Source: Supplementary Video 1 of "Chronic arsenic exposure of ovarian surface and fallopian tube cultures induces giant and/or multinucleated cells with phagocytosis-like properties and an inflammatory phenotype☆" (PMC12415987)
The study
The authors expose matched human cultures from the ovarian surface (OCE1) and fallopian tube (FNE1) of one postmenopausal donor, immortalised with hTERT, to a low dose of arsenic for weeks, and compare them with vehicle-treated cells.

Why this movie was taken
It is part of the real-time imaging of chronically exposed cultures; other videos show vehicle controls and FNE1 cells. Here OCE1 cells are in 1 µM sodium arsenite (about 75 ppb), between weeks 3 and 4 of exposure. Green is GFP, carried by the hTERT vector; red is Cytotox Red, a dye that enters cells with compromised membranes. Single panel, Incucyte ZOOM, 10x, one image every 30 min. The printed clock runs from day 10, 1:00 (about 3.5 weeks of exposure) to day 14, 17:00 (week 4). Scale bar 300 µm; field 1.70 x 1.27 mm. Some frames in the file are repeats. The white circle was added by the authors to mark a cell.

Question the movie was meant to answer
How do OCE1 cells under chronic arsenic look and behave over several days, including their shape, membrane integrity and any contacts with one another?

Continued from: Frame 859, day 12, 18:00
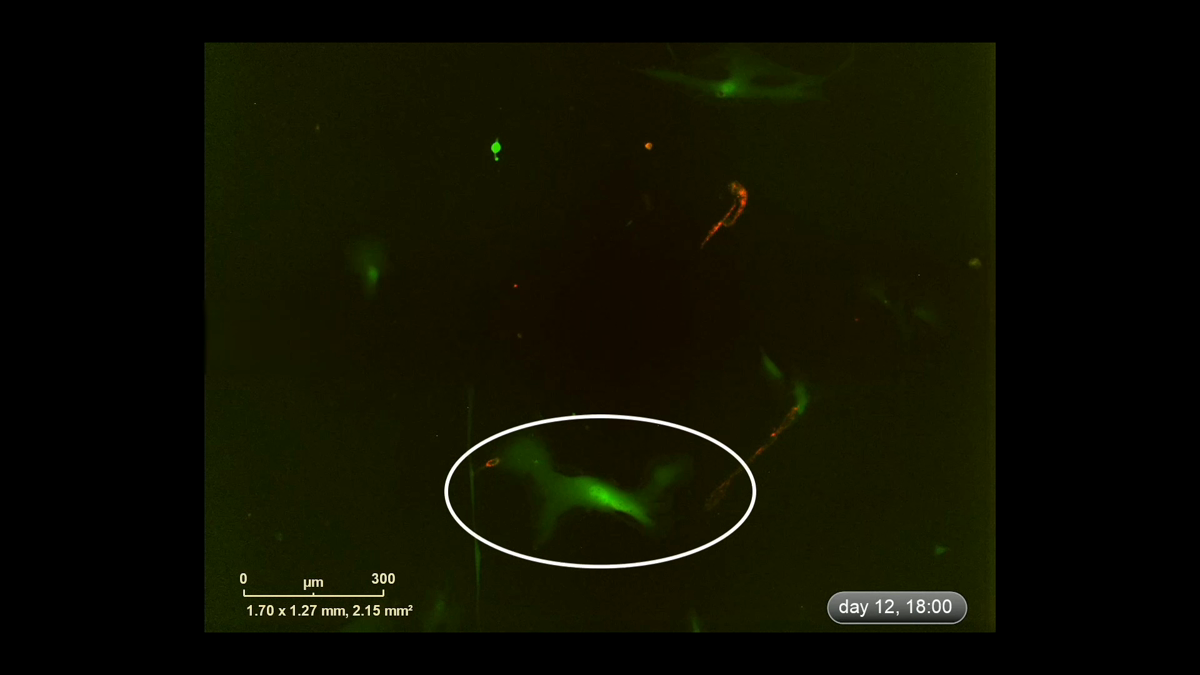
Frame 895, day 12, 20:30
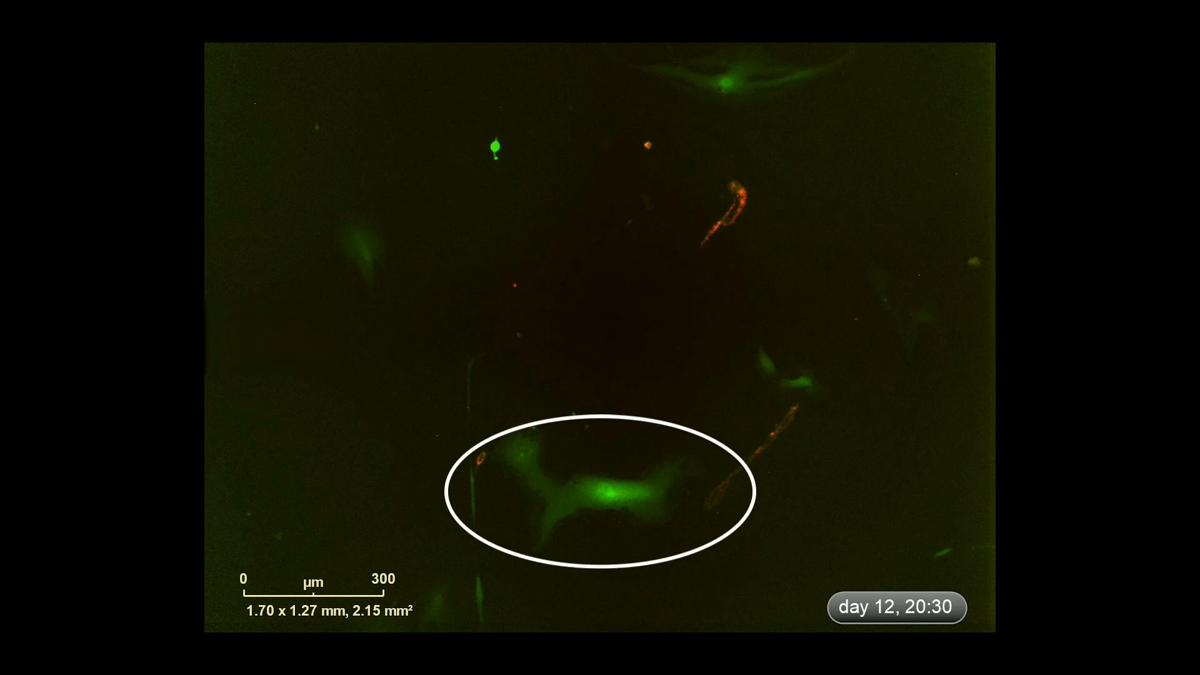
The thin neighbouring spindle parts in two. At 20:00 it is still one GFP-bearing line over 400 µm long with two brighter swellings; at 20:30 its middle is gone, leaving two separate spindles with a gap of about 130 µm. One cell may have divided or been pulled apart without visible rounding, but two cells lying end to end would look the same. The upper piece holds the tethered dye-positive ring, which pivots on its strand, and its far tip has advanced about 70 µm into a small fan, probably by active protrusion.

The circled giant finishes respreading and turns its long axis. The notch between its two arms facing the dead rod fills with lamella between 19:00 and 20:30, while the dark-edged, oblique ridge along the lower arm disappears and the bright body swings roughly in line with the new lamella. Probably a tension-bearing actin bundle relaxed as protrusion bridged the gap. GFP still grades smoothly from centre to edge, with no large cavity, no second outline and no dye uptake, which favours a single viable cell.

The small cell at the dead rod's tip turns and backs off by about 35 µm, so that contact does not lead to engulfment.

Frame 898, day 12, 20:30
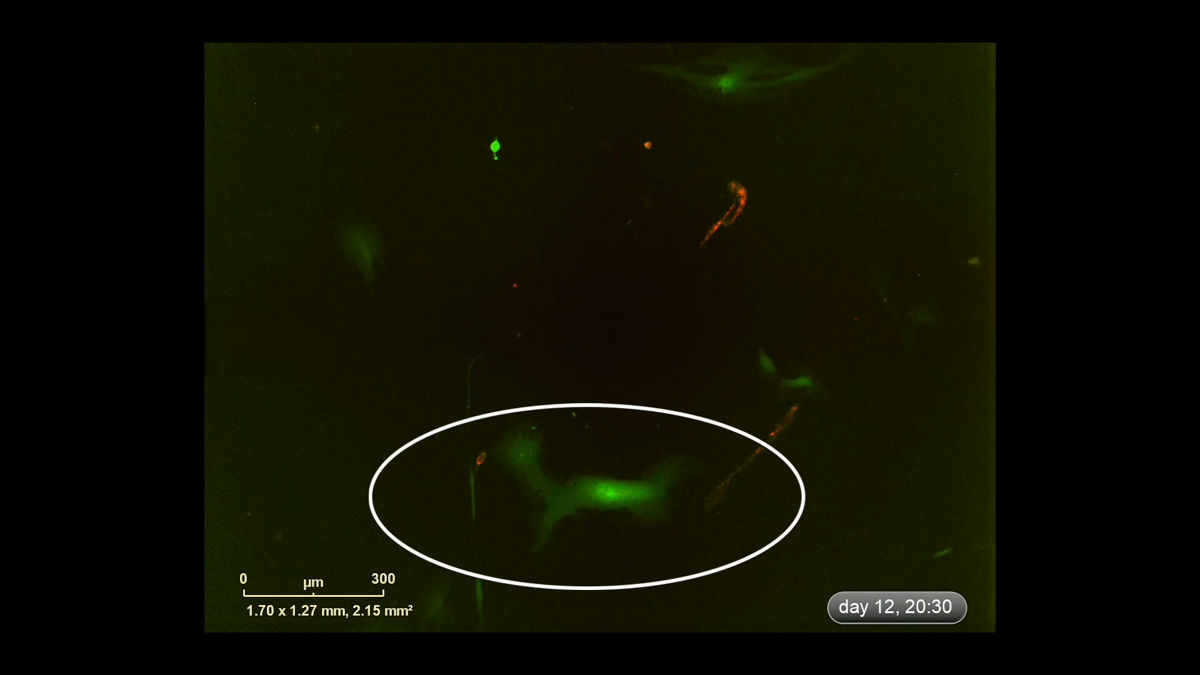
The system has not changed: the clock still reads day 12, 20:30 and every cell holds the same shape and position, so this is a repeated image and says nothing about whether the giant has paused. Only the authors' circle has widened, now taking in the dye-positive ring, part of the thin spindle and the near end of the dead rod.

At this moment the giant spans roughly 430 µm, with one broad arm ending about 30 µm short of the ring and the opposite lamella a similar distance from the rod. The ring hangs by a thin strand from the upper of the two spindles that have just parted, but neither dead remnant is visibly enclosed by a living cell. Fine dark specks in the giant's GFP-rich centre could be small vesicles or residual cargo from its earlier meal, though this resolution cannot identify them. It retains GFP and shows no overt dye uptake.

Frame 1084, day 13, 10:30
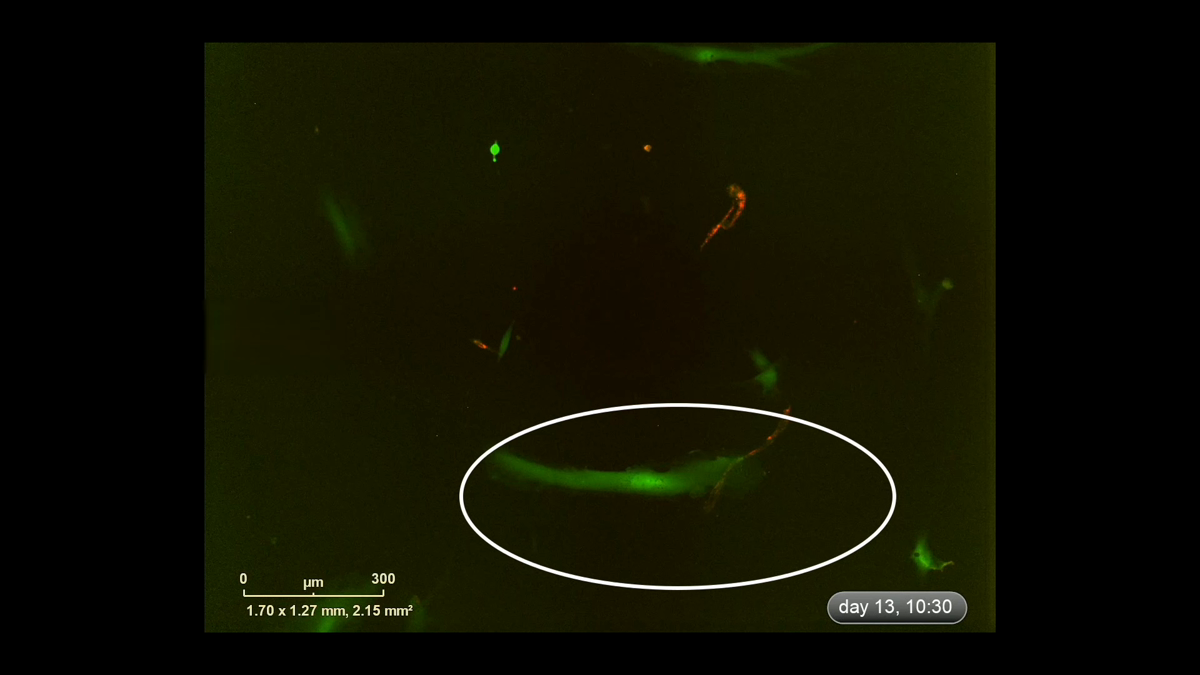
The giant polarises toward the long dead rod and reaches it. Its leading lamella touches the rod by about 2:00, and its forked rear lets go in stages: one arm thins away between 3:30 and 8:30 while the other draws into a smooth tail. The bright centre advances about 85 µm, leaving a band nearly 600 µm long. By 10:30 its dim front overlaps the rod and extends past it, and the formerly straight rod is bent. This suggests adhesion and traction, though the small cells at the rod's tip could also pull. No GFP-free cavity surrounds the rod, so engulfment is not shown, and the giant shows no overt dye uptake.

The upper thin spindle slides its body along its fan-tipped process, shortening from about 350 to 80 µm by 1:00 and hauling its tethered dye-positive ring some 230 µm. The other spindle crawls out of view on its own, so both pieces behave as living cells.

The two small cells at the rod's tip overlap into one multi-pointed outline; clustering and fusion cannot be separated. A GFP-bright cell with a round GFP-free hole and a dye-positive fleck crawls in from the field's edge by 3:00, possibly another cell holding debris.

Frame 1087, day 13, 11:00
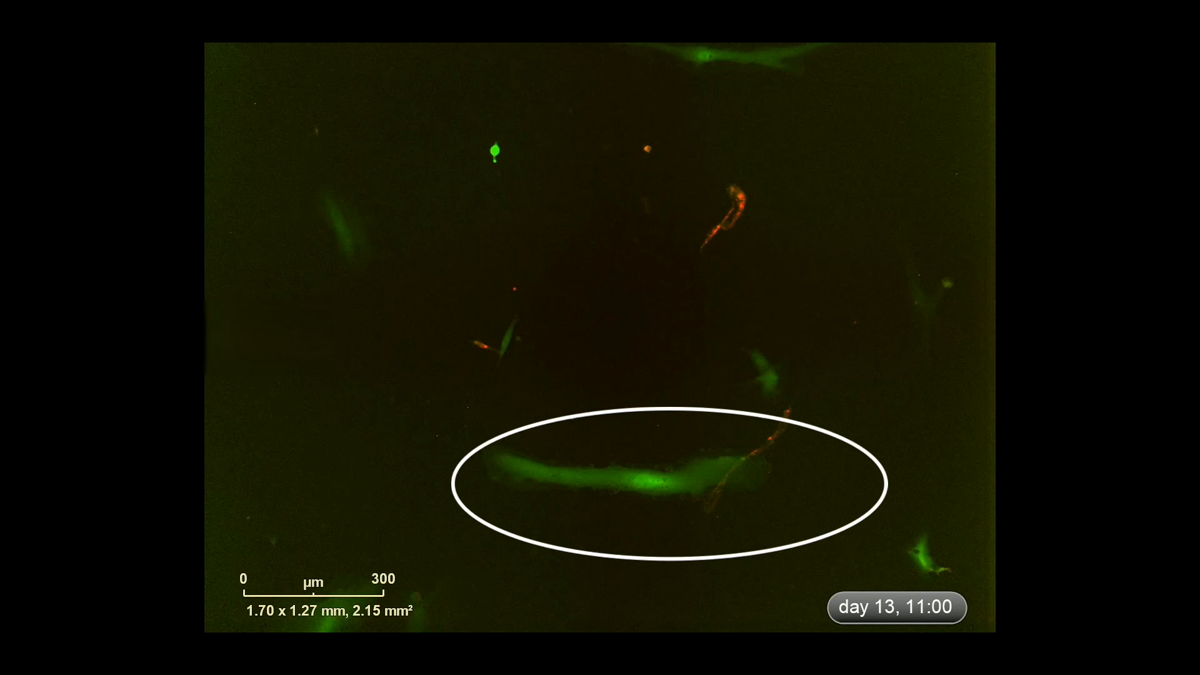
The circled giant keeps feeding cytoplasm into the lamella that has crossed the dead rod. The faint GFP beyond the rod becomes brighter and its rim advances roughly 10-20 µm in half an hour, only modestly above the register error, while the bright centre barely moves. Protrusion is probably leading, with the thick cell body yet to follow. Fine irregular fringes along both flanks could be ruffles or retraction fibres.

The rod keeps its bend and position and remains traceable across the GFP, with no cavity around it, so the giant is still only over or under it. The opposite end of the giant broadens slightly into a ragged fan rather than releasing, so the cell is still attached and active at both ends. It retains GFP without overt dye uptake.

The small spindle lengthens and tilts, its lower end still meeting the tethered remnant. The two cells near the rod's tip hardly change.

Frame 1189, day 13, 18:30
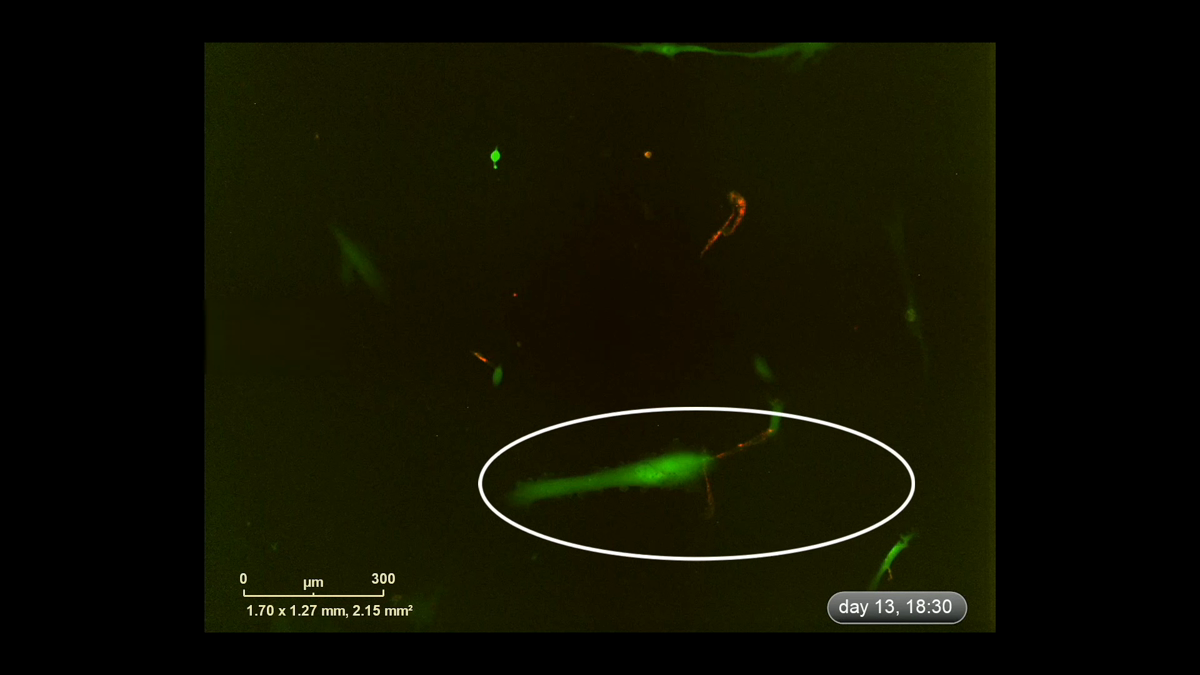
The circled giant reverses its advance and pulls on the dead rod, showing that it was attached rather than merely overlapping. The lamella beyond the rod withdraws by 14:30, so it was a short-lived probe. Cytoplasm then gathers in a second bright lobe at the front by 16:00 and merges with the original bright centre by 18:30. The giant shortens from about 600 to 440 µm, probably through actomyosin contraction. Its tip drags the middle of the rod roughly 80 µm into a sharp kink, while the rod's lower end stays anchored. No cavity forms around it, so this is traction, not engulfment.

At the rod's other end, one of the two overlapping small cells separates and stretches along the tip, so they had not fused. The dead rod now links two living cells and may transmit tension between them.

The small spindle compacts while its tethered remnant swings around and back. The giant retains GFP, and no cell newly takes up dye.

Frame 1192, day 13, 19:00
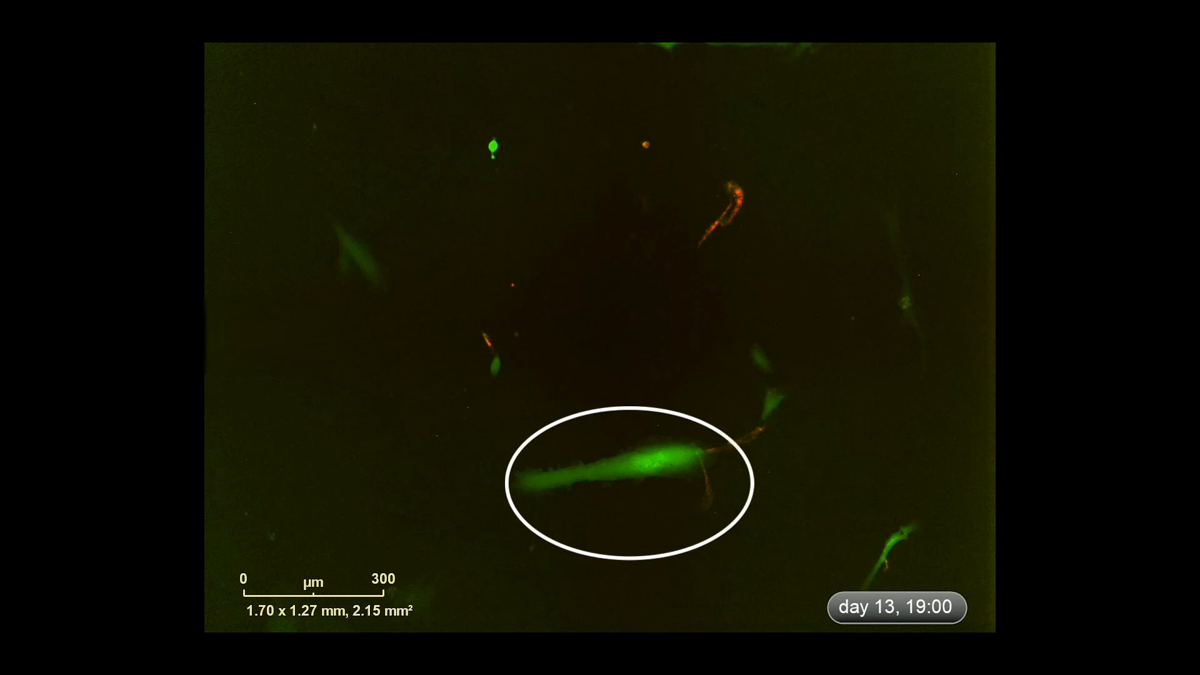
The small cell at the dead rod's tip appears to let go, breaking the link between two living cells that I described half an hour earlier. Measured against fixed debris, because the whole field shifts by about 20 µm, the rod's tip moves roughly 20 µm away from the cell and its taut segment becomes slightly curved. The cell itself changes from a narrow body overlapping the tip to a wedge whose broad edge faces away, leaving a gap of about 15 µm. This fits loss of adhesion and relief of tension, though a thin, GFP-poor connection could remain.

The circled giant keeps contracting: both ends draw in by about 20 µm, bringing it to roughly 400 µm, while the bright centre barely moves. The rod's kink stays at its tip and the lower end remains in place, so the giant still holds the remnant without engulfing it. It retains GFP and shows no dye uptake.

The compact spindle's tethered remnant swings by about 25 µm.

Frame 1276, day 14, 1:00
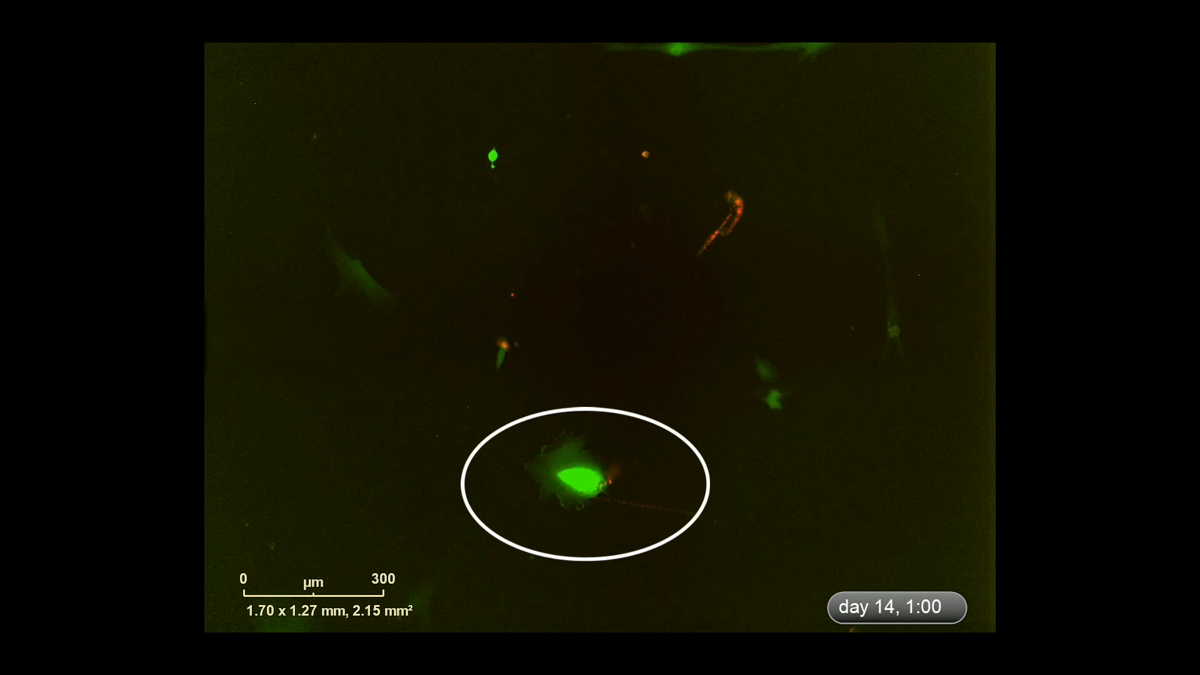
The circled giant contracts in on itself and tows the dead rod along. Both ends draw in until 21:00, cutting its length from about 400 to 220 µm. The rod-bearing end keeps retreating, by about 200 µm overall, while dim, ruffle-edged lamella re-forms at the opposite side. GFP concentrates into an oval about 100 by 65 µm within a skirt, much like the earlier contracted state. That repetition favours actomyosin contraction of one cell over a rounded second cell.

The rod's released tip swings free by 20:00, confirming that the small cell had let go. The folded rod then hangs from the giant's edge as two limbs: the freed limb swings upward and shortens into a clump, folded or turned end-on, while the other, still anchored at its far end, is drawn out from about 110 to 200 µm as the giant pulls away. Small dark vesicles or blebs at the contact could mark attempted uptake, but the clump stays outside, and the giant keeps its GFP without overt dye uptake.

The small spindle's tethered remnant shortens into a spot at the cell's tip, either drawn in close or turned end-on; engulfment is not evident.

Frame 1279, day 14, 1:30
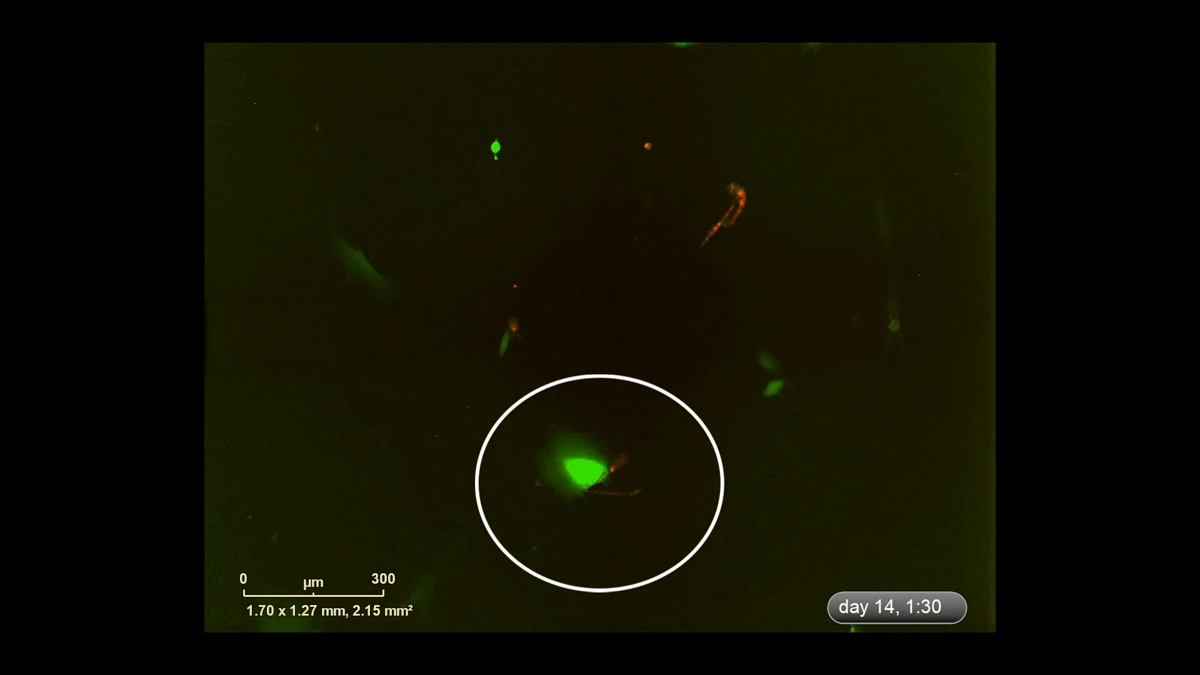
The circled giant has now torn the dead rod free of its far anchorage. The thin strand, straight and about 200 µm long half an hour ago, is now a thicker, slightly curved piece of roughly 110 µm. Corrected for a field shift of about 20 µm, its far end has sprung some 130 µm toward the giant while the bright cell body has barely moved. That fits recoil of a stretched remnant rather than active crawling, and supports the idea that the giant's contraction had loaded it with tension.

The strand's near end now lies at the giant's lower edge, and the clump keeps its contact. The vesicle-like rings there have given way to a dark, oblique cleft, perhaps a membrane fold, but no cavity shows uptake. The skirt draws in by about 20 µm on the far side and loses its ruffled rims, while GFP is retained.

The small spindle lengthens and its tethered remnant shifts outward, so that remnant was not engulfed.

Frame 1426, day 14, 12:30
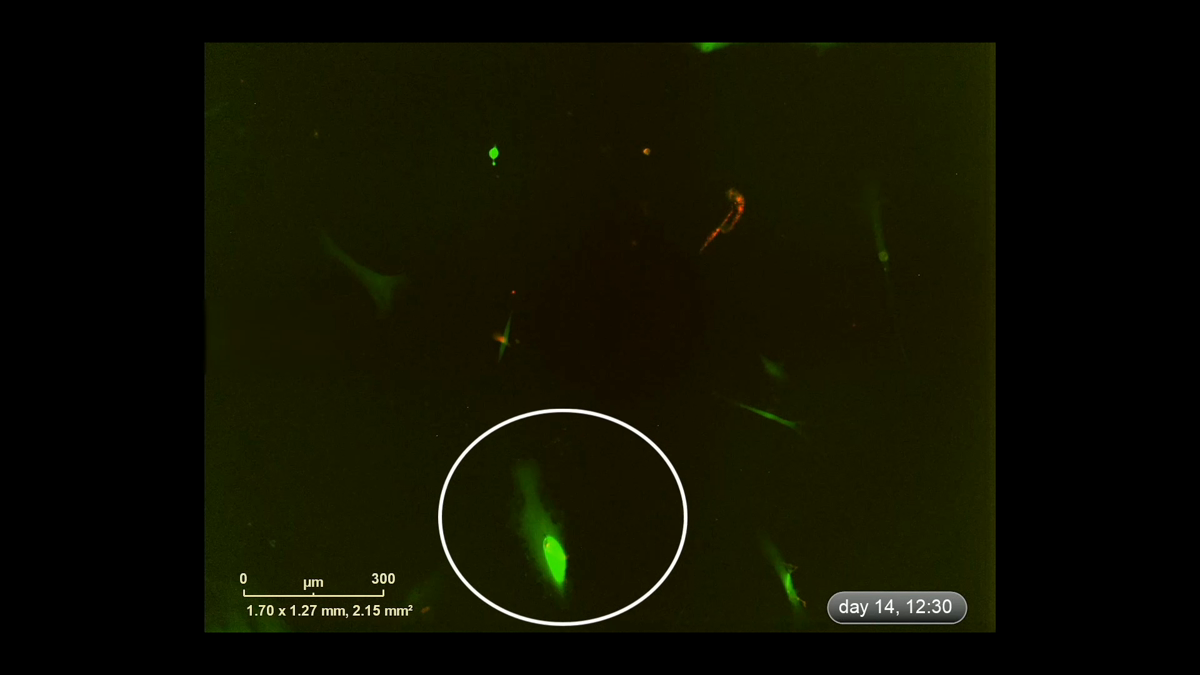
The circled giant appears to engulf a second meal, this time the rod it tore free. As its bright body turns, the remnant swings over the skirt by 3:00, shortens to a clump at the flank by 7:00 and is reduced to specks along the GFP-rich edge by 8:30. At 10:30 a small dark cavity holds a streak there, and by 12:30 a dye-positive spot lies inside the bright oval's rear end. This probably reflects piecemeal, actin-driven uptake following traction and folding; some fragments could have detached or remain on the surface.

The giant also becomes polarised: its body advances about 180 µm, mostly after 5:00, trailing a lamella that makes it about 300 µm long. It retains GFP.

A cell crawling in from the edge carries dye-positive flecks yet keeps GFP, favouring adherent debris over membrane failure. The small spindle still holds its remnant, now crosswise, without clear engulfment, while one of the two small cells stretches into a thin spindle.

